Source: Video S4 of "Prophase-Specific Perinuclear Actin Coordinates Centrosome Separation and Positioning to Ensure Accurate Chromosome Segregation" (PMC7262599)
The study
The authors use human U2OS cdk1as cells, which the ATP analogue 1NM-PP1 arrests in late G2 by inhibiting Cdk1. They film centrosomes before nuclear envelope breakdown and test which motors and cytoskeletal components affect their movement and position. The kinesin Eg5 pushes centrosomes apart; STLC inhibits it.

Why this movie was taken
It tests the role of actin. Cells were held about 20 h in 1NM-PP1 plus STLC, then STLC was washed out before imaging to reactivate Eg5, with the G2 arrest kept. Left panel: control. Right panel: cells pretreated for 1 h with cytochalasin D, which blocks actin plus-end polymerization. Green: GFP-alpha-tubulin (microtubules). Red: RFP-PACT (centrosomes). Scale bars 10 µm. Each panel has its own clock (apparently h:min:s) and scale; the last frame reads 03:11:58 on the left and about 02:41:57 on the right. The methods give maximum projections, usually 5 min apart.

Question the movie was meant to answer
How do the centrosomes move, and where do they lie relative to each other and the nucleus, after STLC washout with or without cytochalasin D?

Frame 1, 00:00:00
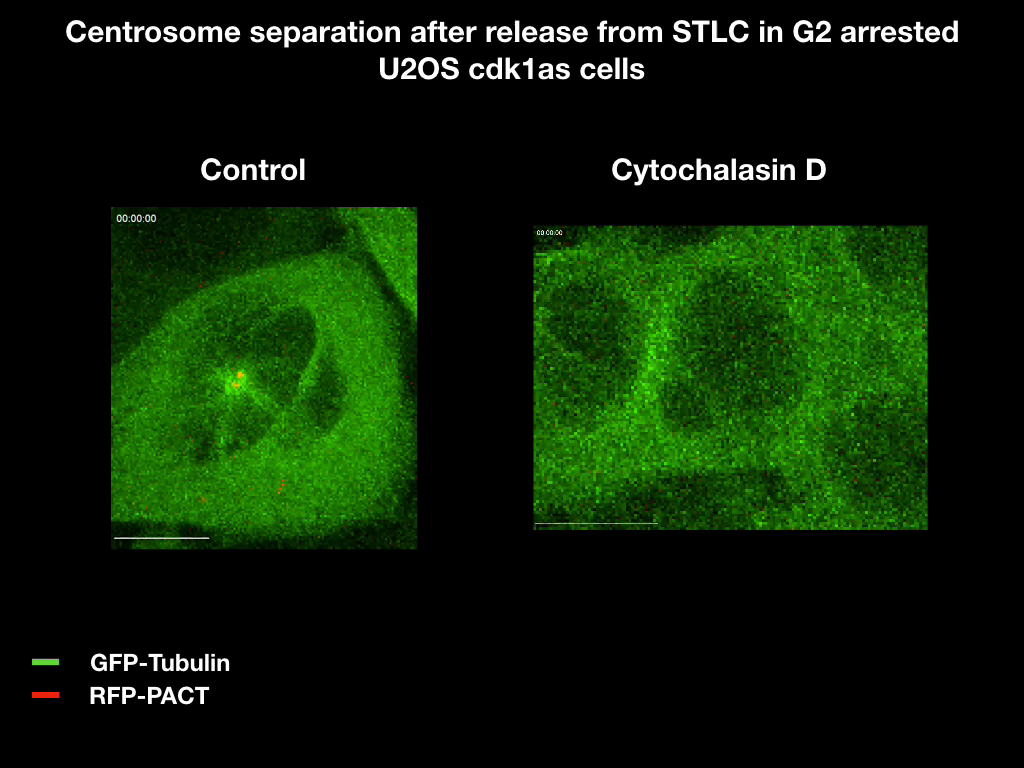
The centrosome pair is the cell's main microtubule-organizing centre, and before mitosis the two centrosomes must part to build a bipolar spindle. Tetrameric Eg5 normally slides antiparallel microtubules from the two asters apart. Dynein on the nuclear envelope and actomyosin at the cortex can also pull on or anchor asters in other cells. Here Cdk1 inhibition holds cells in G2 with the nuclear envelope intact, so STLC washout lets Eg5 restart without mitotic entry. Cytochalasin D then asks whether actin dynamics help drive or position the separating centrosomes.

In the control cell, the centrosomes are still an unseparated pair: two RFP-PACT foci lie only about 1 µm apart within one shared tubulin focus, as expected after long Eg5 inhibition. Microtubule bundles radiate from this focus across a lobed nucleus, which excludes GFP-tubulin, and another bundle follows a nuclear fold. The pair lies over or in an indentation of the nucleus; a projection cannot tell which. The microtubules may be helping to shape these folds.

In the cytochalasin D cells, nuclei also exclude tubulin, and tubulin is densest in the strip between two neighbouring nuclei. No PACT pair stands out from the noise, so their starting separation cannot be judged yet.

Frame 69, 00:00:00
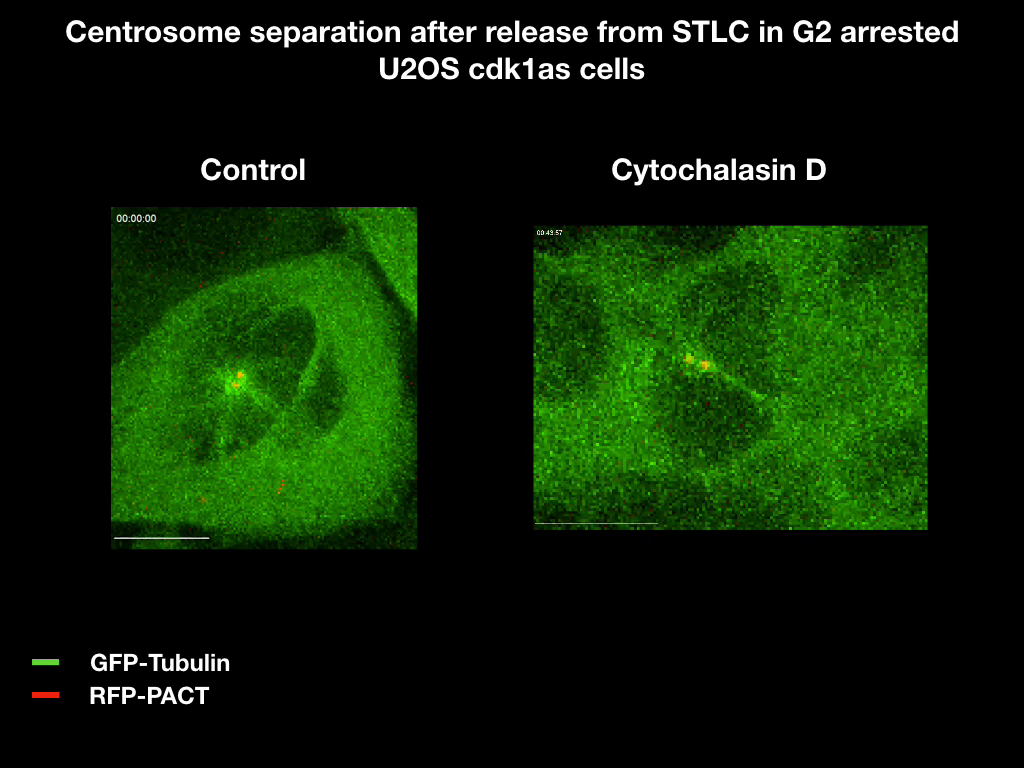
In the cytochalasin D cell, the centrosome pair begins to open without normal actin assembly. PACT becomes clear as one compact focus by about 8 min, in the tubulin-rich strip beside the nucleus. It probably came into focus there, because new centrosomes would not form this way. The focus becomes elongated near 34 to 36 min, and by 44 min two foci lie roughly 1.5 µm apart. Eg5 recovering from STLC is the likely driver, though a pair tilting into the image plane could add to the apparent separation.

Meanwhile the pair moves from the outer nuclear edge into a cleft. By 22 min three tubulin-free bodies surround it, two large lobes and one small one. The small body shifts past the pair and drops from view by about 44 min, so it may be a separate micronucleus or a lobe leaving focus. The two large lobes remain, with a microtubule bundle running along the cleft between them. Microtubules may be deepening this furrow, perhaps with dynein tethering them to the envelope; nuclear rotation or a focus change could also reveal it.

The control clock is still at zero, so the panels cannot yet be compared for speed.

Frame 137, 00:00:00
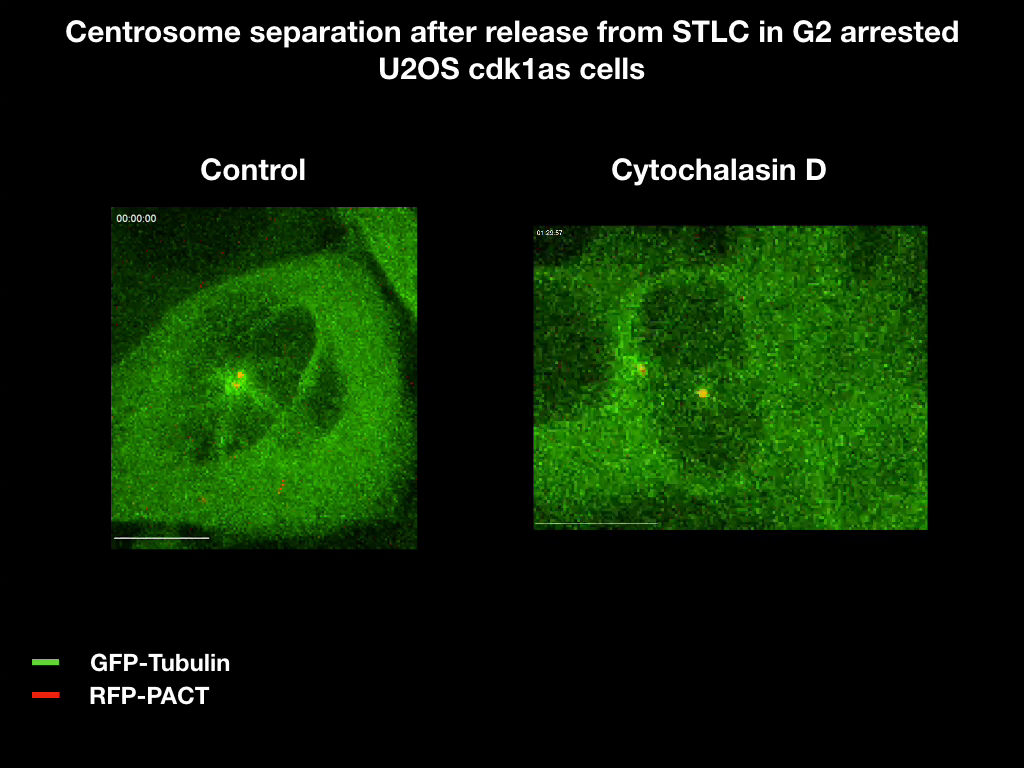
Without normal actin assembly, the centrosomes still separate quickly, then stop moving apart. The two PACT foci go from about 1.5 µm apart at 44 min to 3 µm at 52 min and 5.5 µm at 60 min, roughly 0.25 µm/min. They then stay between about 5.5 and 6 µm until 82 min, dip below 5 µm near 85 min and are back at 5.5 µm by 90. The fast phase fits reactivated Eg5 sliding antiparallel microtubules. The plateau, with its brief inward step, suggests that inward forces or nuclear tethering now balance Eg5, or that the overlaps between asters have run short; movement in depth would be hidden by projection.

Both centrosomes stay with the nucleus, one at its edge and the other projecting over its middle, so they have not reached opposite sides. The long bundle in the cleft is lost between 52 and 54 min, and the cleft softens to a waist, although the two lobes can still be told apart through 90 min. This timing fits microtubules having held the furrow deep, though nuclear rotation or focus remains possible.

The control clock has not started, so no actin effect can be judged.

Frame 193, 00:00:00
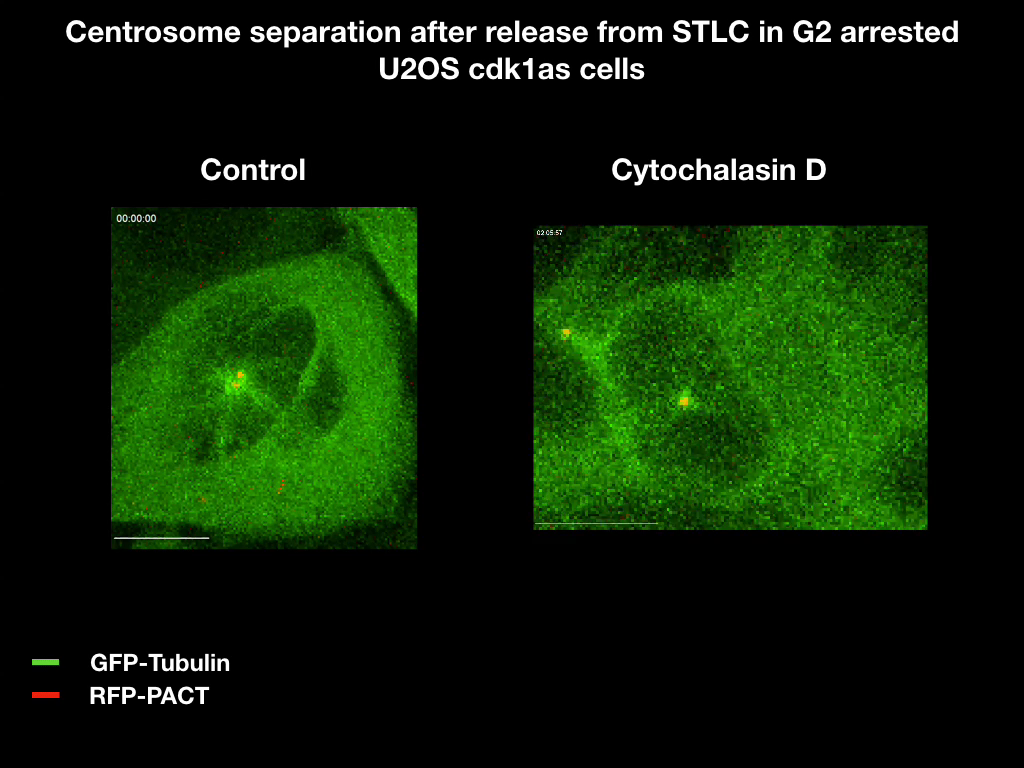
Without normal actin assembly, the centrosomes resume separating after a pause, and one leaves the nuclear edge. The two PACT foci part steadily from about 5.5 µm at 90 min to 11 µm at 126 min, roughly 0.16 µm/min and slower than the first burst. The plateau in my last note was therefore a pause, not the end of separation.

The movement is lopsided. The outer centrosome travels away from the nucleus to the border of the neighbouring nucleus, trailing a tubulin-rich wedge back to the strip between them, while its partner stays over the middle of its nucleus. Eg5 could still be sliding long antiparallel overlaps, but no bundle clearly links the two asters. Dynein pulling on the outer aster, or weaker tethering to the nucleus, is equally plausible. Cytochalasin might loosen such a restraint, but one cell cannot show this.

The control remains at time zero, so this detachment cannot yet be attributed to actin loss.

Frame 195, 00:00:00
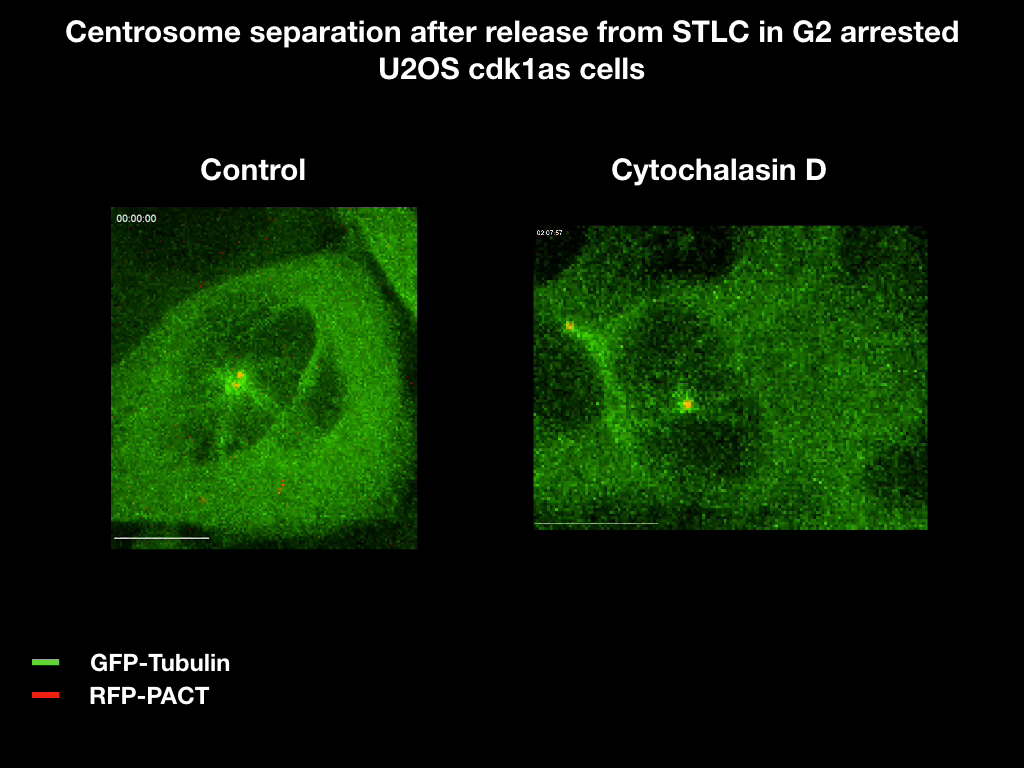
Without normal actin assembly, the separated centrosomes essentially hold their positions over these two minutes (cytochalasin clock 02:05:57 to 02:07:57). The PACT foci are about 11 to 11.5 µm apart, a difference too small to tell from positional noise, so this interval cannot show whether separation has ended.

The microtubules of the outer aster are easier to read, but not because the cell has assembled more of them. Background drops by a similar amount over nuclei and cytoplasm alike, which is an imaging or display change rather than biology. Against it, the tubulin wedge behind this centrosome resolves into a curved bundle that runs along the near side of the nucleus, in the strip between the two nuclei, rather than toward the partner centrosome. Its path gives no support for a direct Eg5-bearing overlap between the asters now, although sparse microtubules could be missed. Dynein pulling along the envelope or cortex remains possible. The inner centrosome keeps a small aster near the nuclear waist, probably still held there.

The control remains at time zero.

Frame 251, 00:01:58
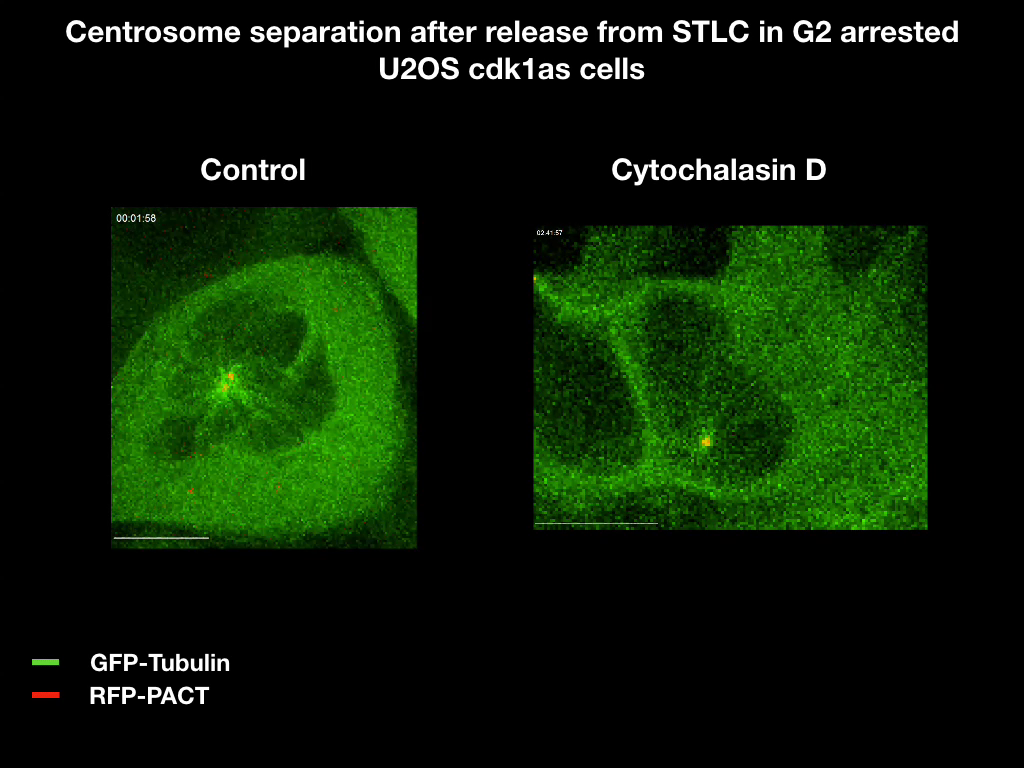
Without normal actin assembly, separation resumes after the short hold, and this time both centrosomes move. The PACT foci part from about 11.5 µm at 128 min to 19 µm near 152 min, roughly 0.3 µm/min, as fast as the first burst. From then to 162 min the outer focus is at the limit of the field, so 19 µm is a minimum. Wide separation in this cell therefore does not need full actin dynamics.

The inner centrosome shifts about 3.5 µm to sit in the nuclear waist, partly carried by the shifting nucleus. As it does so, a microtubule bundle from it again fills a deepening cleft between the two lobes, clear by 144 to 152 min. The outer centrosome travels past the neighbouring nucleus, trailing a tubulin bundle continuous with the strip between the nuclei. No cell borders are resolved between these nuclei, so I cannot tell whether it is beside another cell's nucleus or a second nucleus of its own. Eg5 may still be pushing: in another G2-arrested cell from this study, inhibiting Eg5 lets centrosomes roughly 10 µm apart come together in about an hour. Dynein pulling, or loss of an inward actin force, could add to it.

The control clock has now started: after 2 min the pair is still about 1 µm apart within a strong aster. Its nuclear folds look different, through either a focus change or remodelling.

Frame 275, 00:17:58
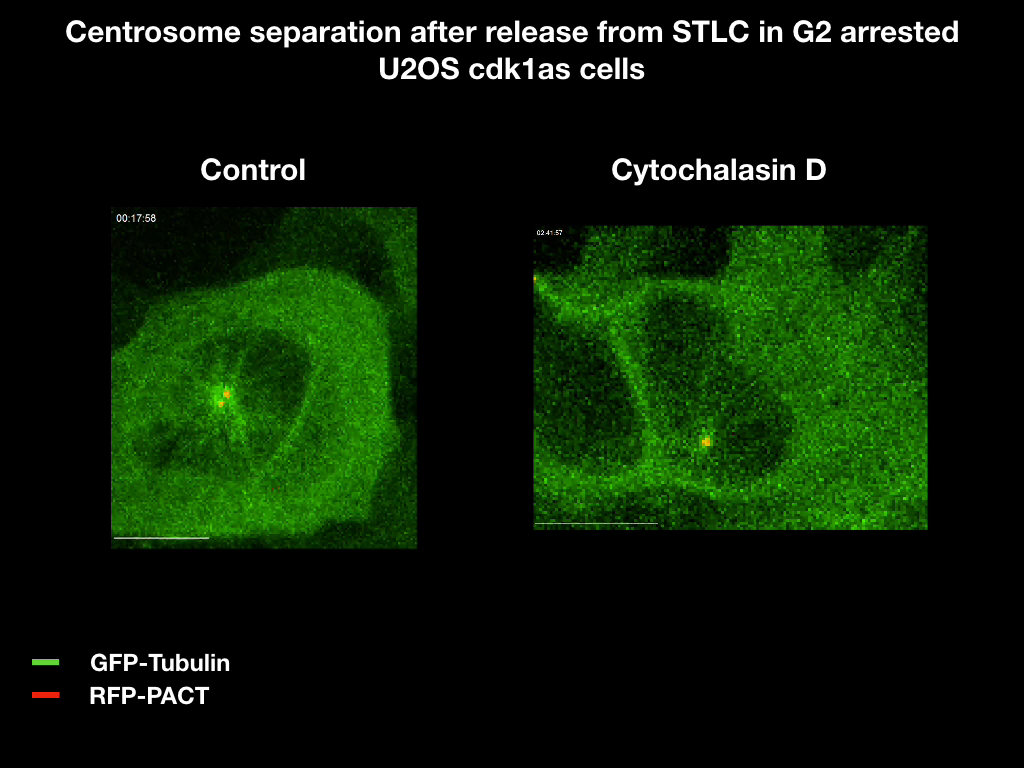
In the control cell, Eg5 has not yet visibly parted the centrosomes. The two PACT foci stay about 1 to 1.5 µm apart through 18 min, and only the axis of the pair wobbles. The pair shifts nearly 2 µm, but the nucleus and cell edge move with it, so this is not active centrosome travel. STLC may still be leaving Eg5, or a remaining linker or balancing inward forces may hold the pair. The cytochalasin cell opened only after about 36 min on its own clock, so this lag reveals no actin effect.

The shared aster stays strong while the nucleus it spans changes shape. The fold opposite the centrosomes and its bundle are lost by about 8 min. From 10 to 12 min, a long curved bundle lines the nucleus's far side as its outline there becomes smoother. Microtubules may be relocating with the relaxing envelope, although nuclear rotation or focus could contribute.

The cytochalasin recording has ended and holds its last frame.

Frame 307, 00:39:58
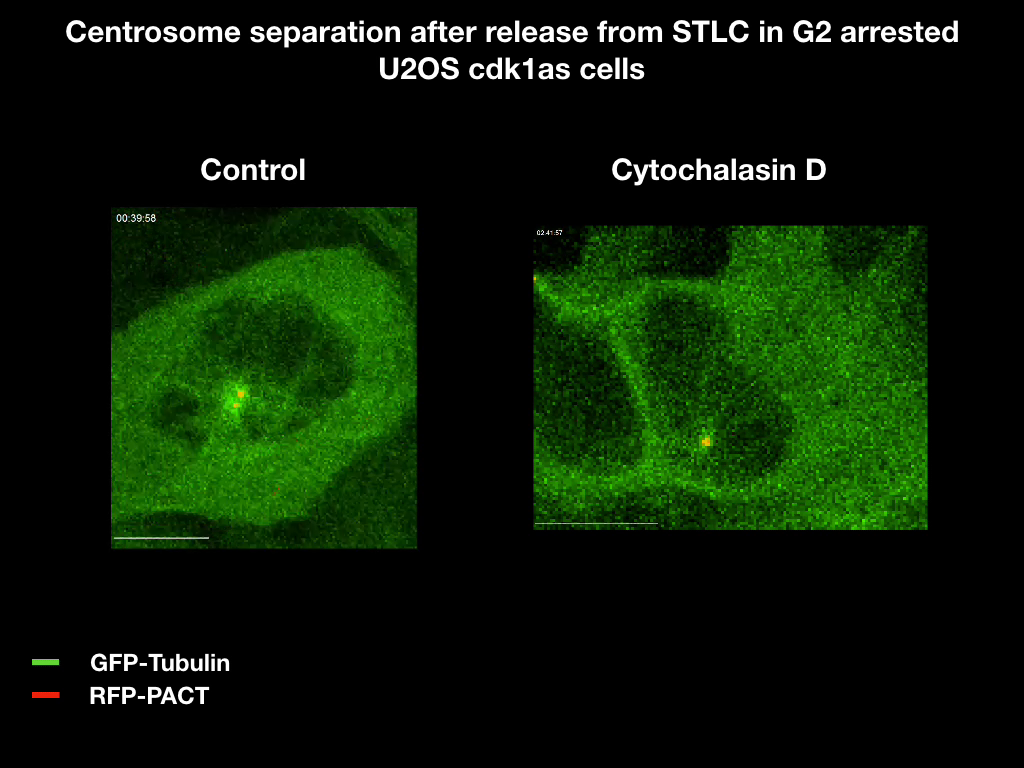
In the control cell, the centrosomes remain an unseparated pair through 40 min. The PACT foci vary between about 0.7 and 1.4 µm apart and end no wider than before. Reactivated Eg5 has either not recovered enough force or is still opposed by a linker or inward pull. The cytochalasin cell's foci were only about 1.5 µm apart at 44 min, so no actin effect is evident yet.

The shared aster is far from idle. Between 18 and 26 min the far curved bundle shifts toward the centrosomes and shortens. By 28 min, spoke-like bundles radiate from the pair between several nuclear lobes. By 36 min one long bundle fills a cleft reaching the far side, and by 40 min it has faded, leaving a large rounded lobe and a smaller separate-looking one. Microtubules are probably drawing in and releasing envelope folds, perhaps through dynein, though focus or nuclear rotation could contribute. Dim nuclear area beyond the curved bundle suggests it lay in a fold, rather than along the nuclear margin as I wrote.

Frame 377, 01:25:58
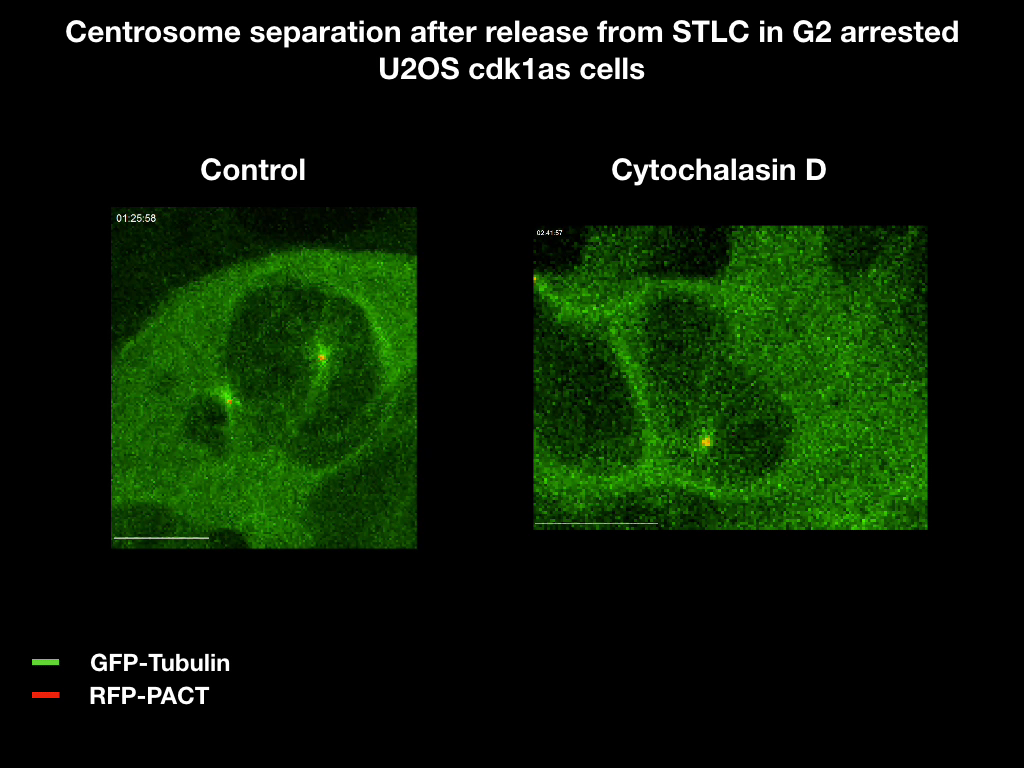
In the control cell, the centrosomes finally part, so the earlier hold was a lag rather than failed separation. The PACT foci are still about 1 µm apart at 54 min, then reach 4 µm at 62, 7 µm at 70 and nearly 11 µm at 86. The initial rate, about 0.4 µm/min, falls to roughly 0.2 later. Recovering Eg5 probably overcame a linker or inward forces.

The shared aster splits into two, and movement is lopsided: one centrosome stays at the nuclear edge beside the small lobe while its partner crosses beyond the middle of the large lobe. The traveller's clearest bundles run across the separation axis, probably in a nuclear groove, and no lasting bundle joins the asters. That does not exclude Eg5 working on sparse overlaps: in another G2-arrested cell from this study, centrosomes about this far apart come back together once Eg5 is inhibited. Slowing therefore suggests growing inward resistance or shorter overlaps, with dynein along the envelope a possible helper. The large lobe meanwhile becomes rounder.

The cytochalasin cell opened earlier on its own clock but paused near 6 µm. Actin might affect persistence or nuclear attachment, but one cell per condition cannot show it.

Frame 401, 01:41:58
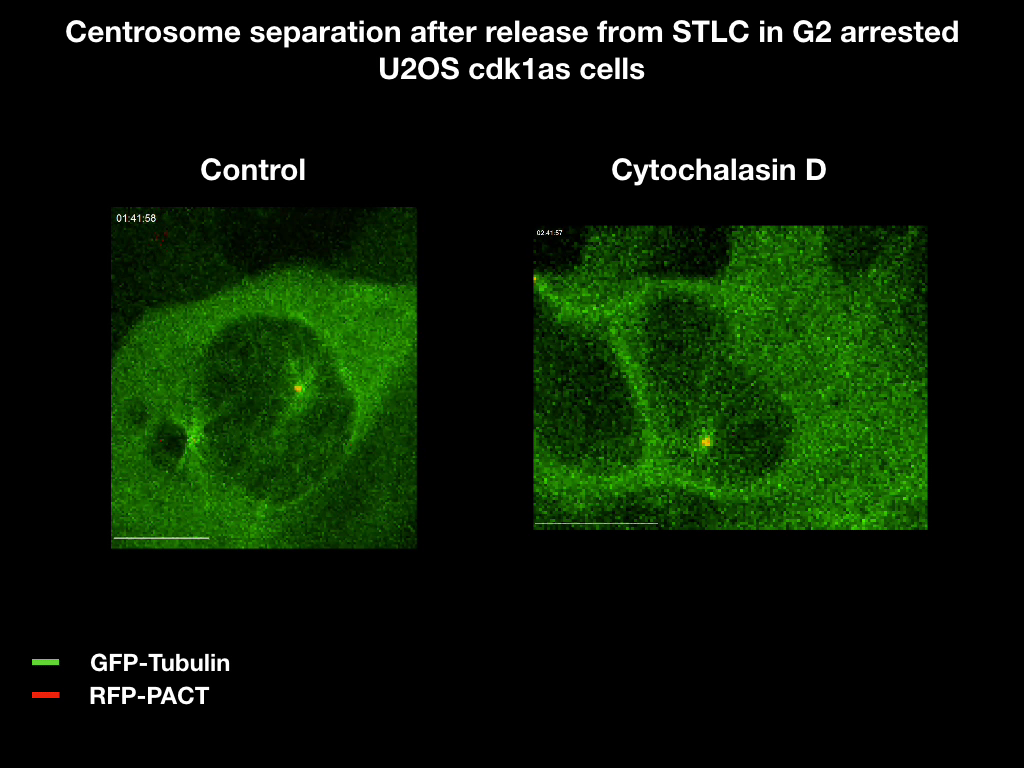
In the control cell, separation has largely stalled. The PACT foci stay about 10 to 11 µm apart from 86 to 96 min, then reach about 12 µm by 102 min, a small gain made uncertain by the edge centrosome's weak PACT signal, probably from focus. The nucleus drifts 4 to 5 µm and the traveller goes with it, holding its place over the large lobe. Such comovement suggests tethering to the envelope, perhaps by dynein, with outward and inward forces nearly balanced. Like the cytochalasin cell's hold near 6 µm, this may be only a pause.

The edge centrosome stays within 3 µm of the small lobe's centre throughout, so part of the late gain may be the two lobes parting. Its aster looks star-like between them by 102 min; the small lobe may be a separate micronucleus. The traveller's long cross-bundle fades near 92 min, is back by 98 and shortens again by 102, while the traveller keeps its place over the lobe. The bundle is therefore dynamic or moving in and out of focus, and its brief absence cannot show whether it helps hold this position.

